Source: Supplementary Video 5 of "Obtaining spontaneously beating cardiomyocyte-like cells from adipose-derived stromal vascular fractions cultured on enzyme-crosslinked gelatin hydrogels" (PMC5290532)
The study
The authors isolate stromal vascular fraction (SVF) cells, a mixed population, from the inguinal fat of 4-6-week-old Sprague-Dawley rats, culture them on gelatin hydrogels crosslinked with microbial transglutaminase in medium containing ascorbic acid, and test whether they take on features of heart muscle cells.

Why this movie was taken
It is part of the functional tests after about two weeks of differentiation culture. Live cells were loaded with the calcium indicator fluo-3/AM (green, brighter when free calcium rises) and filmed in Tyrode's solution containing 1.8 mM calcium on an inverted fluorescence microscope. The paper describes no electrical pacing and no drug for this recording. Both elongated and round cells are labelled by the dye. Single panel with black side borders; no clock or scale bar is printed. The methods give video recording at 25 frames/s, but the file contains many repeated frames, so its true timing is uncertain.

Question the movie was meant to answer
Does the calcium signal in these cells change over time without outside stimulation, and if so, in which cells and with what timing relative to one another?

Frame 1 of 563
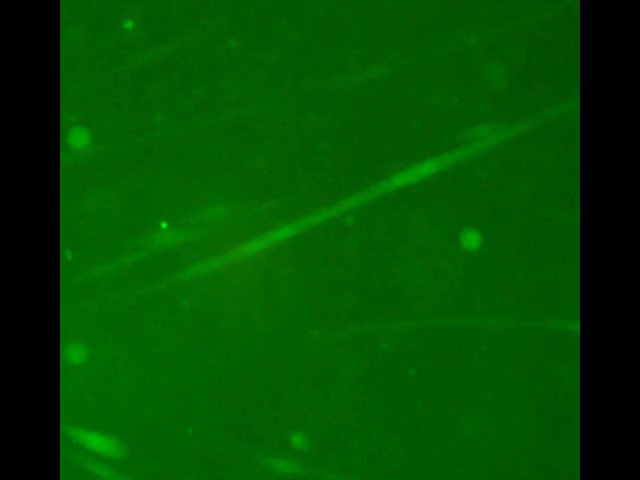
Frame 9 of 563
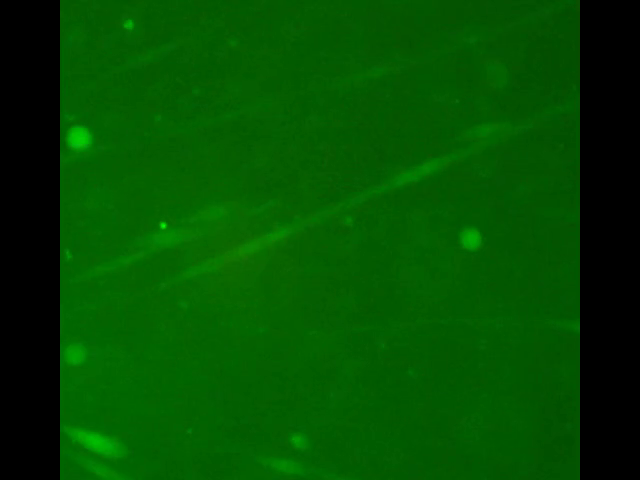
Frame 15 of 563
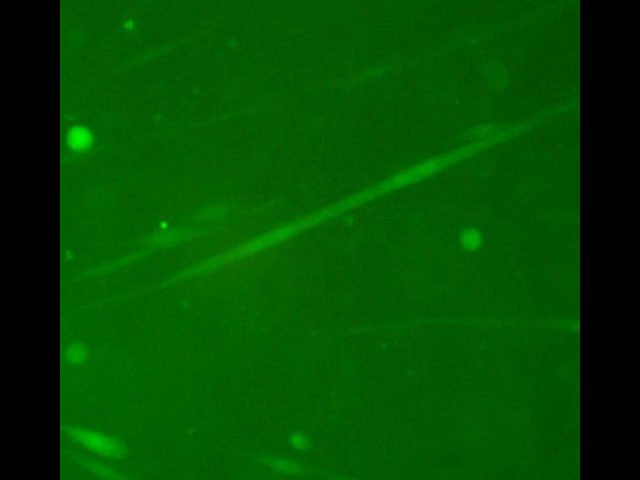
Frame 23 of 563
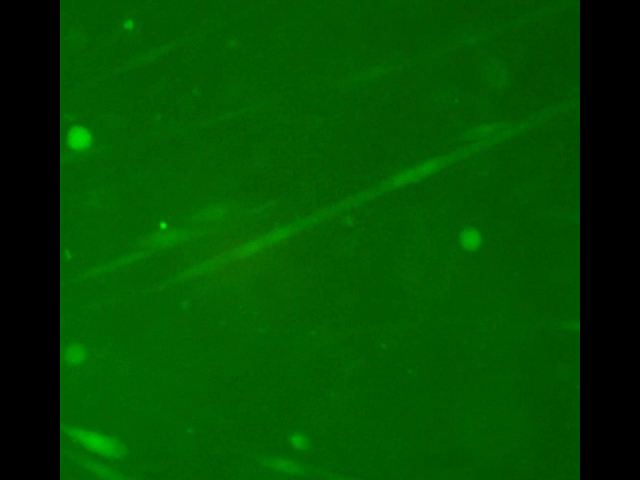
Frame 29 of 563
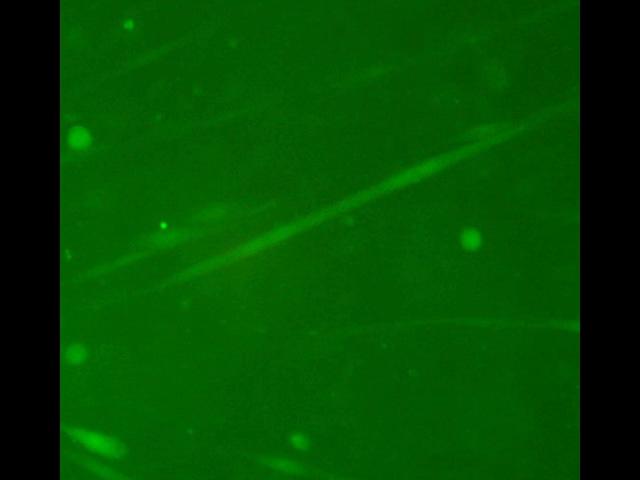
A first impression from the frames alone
A round, unelongated cell is a regular calcium oscillator that gradually speeds up. Seen: the fluo-3 signal of this round cell rises about twofold and falls back 20 times (frames 15 to 535), with a stable outline and position. The interval shortens from about 31 to about 25 frames. Other round cells stay steady, so lamp flicker is excluded. Known: in mouse fat-derived stromal vascular cultures, round cells with calcium oscillations near day 14 have been described as precursors of beating cells (PMC7810870). Inference: this could be a pacemaker-like progenitor, or a stromal, immune or endothelial cell using IP3-driven release. The gradual quickening is not explained by the background; warming, light exposure or slow depolarization could drive it.

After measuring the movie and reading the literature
Round fat-derived cell pulses; quickening may be shared
In a calcium movie of rat fat-derived cells, one round cell pulses about twenty times at a quickening pace, but a neighbouring fibre can be read as quickening too, so a drifting recording clock or a change in conditions may explain most of it.

Fat contains rare cells that can start to beat in culture. Here one culture carries a calcium dye. A long fibre flickers, and a small round cell at the left edge pulses on its own.

The main limit comes first. The film has no true timestamps, this is one cell in one field, and none of the four other movies records calcium. So the pulsing can be confirmed, but the cause of its quickening cannot.

The pulsing is real: 20 cycles, about twofold over background, stable position, no saturation, and a steady round neighbour that excludes lamp flicker. Of three clear round cells, one oscillates regularly, one is steady, and one, at lower left, fires irregularly; the first reader called the others steady.

The interval shortens from 4.3 to 3.4 images, far beyond shuffling, with or without correcting for one image lost between frames 232 and 239. The change is mostly early and levels off by the end.

Is the round cell speeding up, or is the clock? The fibre is the only internal check. It beats near the fastest rate the sampling can show, so it may be quickening throughout or quickening then slowing, and the data cannot choose. Over the whole record a single clock with a fixed rate ratio fits badly, while simulated clock drift fits well. That favours a difference between the cells. But within each half one shared time course fits both cells nearly as well as separate ones, and the ratio changes only from 2.02 to 1.87. A shared drift plus a little ordinary wander is therefore enough. I put 70% on a mostly shared cause, whether capture timing or a physical change such as warming or light, and 25% on an effect mainly in the round cell.

Identity is untested. 'Pacemaker-like' has no support in this movie. Round, calcium-oscillating cells at day 14 are already described as precursors of beating cells in mouse fat cultures (PMC7810870), and separately contracting round cells in rat cultures (PMC4270751). The source paper says in words that round cells show independent, fluctuating transients, and that the strong beam disturbed calcium activity; Figure 6b traces only the fibre. The round cell's trace and trend are unreported.

Verdict: a confirmed oscillation of a known kind, with a quickening that is real in image time but not shown in real time. Time-stamped imaging at 10 or more images per second, at fixed temperature and two light doses, would settle it.

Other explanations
1. Capture interval drifting, replayed evenly (about 40% as main cause). For: re-timed file, lost images, good shared fit in each half, levelling-off late. Against: whole-record single-clock fit fails, though a modest ratio drift repairs it.
2. Shared physical change: warming, light or dye (about 30%). For: same shared fits; authors say calcium activity was vulnerable to the strong beam; no temperature is given for imaging. Against: nothing direct; untestable here.
3. Round-cell-specific acceleration (about 25%). For: single-clock failure, and a fibre reading with no net change fits equally well (R2 .939 v .935). Against: shared fits per half; the fibre's half fits join smoothly as a continuous rise (.507 then .505, after mirroring the first).
4. Alias: true rate one cycle per image higher, or mirrored. For: only about 3.3-4.7 images per cycle. Against: rise takes 0.39 of the cycle, fall is longer, as expected for forward time. About 5%.
5. Focus, movement, lamp, bleaching as the source of the pulses: about 2%; steady neighbour and position, despite the diameter and ring correlations.
6. Non-muscle oscillator (stromal, immune, endothelial; IP3-driven): about 35%; culture is mixed and this cell is unmarked.
7. 2:1 coupling to the fibre: about 5%. The first-half ratio is close to 2 (2.02), but it falls to 1.87.

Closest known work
PMC7810870 (opened) is nearest: mouse inguinal SVF; calcium oscillation 'began at the round phase', with a round oscillating cell at day 14; pooled round cells expressed sarcomere, gap-junction and pacemaker-related genes. Same: tissue, shape, stage, calcium dye. Differs: mouse; no within-recording quickening in the passages read. 
PMC5290532 (source, opened): same movie, round-cell transients in words. 
PMC4270751 (opened): rat adipose stromal cells; round, spindle and rod-shaped cells contract rhythmically and separately from day 9; fluo-3 imaging. Differs: methylcellulose medium; no rate drift in the passages read. 
PMC8533133 (opened): adipose stem cells with oscillations its abstract (seen) calls slow. 
Left as new: only the rate trend in one cell, whose time base is uncertain.

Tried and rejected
My first draft held that a shared clock was about 80% unlikely to explain all of the quickening and stressed independence; the per-half test made me narrow this. Whole-record shared clock with 3-5-term warps fails; clock-only simulation as known-answer control. Second harmonic of the fibre is 4-7% of the first and cannot settle its direction. Second hidden drop: none improves the fits. Fibre fits before the drop correction, which suggested a near-constant rate, were discarded. Fig. 6b could not be matched by eye to the movie's first images, so real seconds were not recovered. Searches for a precedent of acceleration found none directly relevant; weak evidence, as only titles and abstracts were searched.

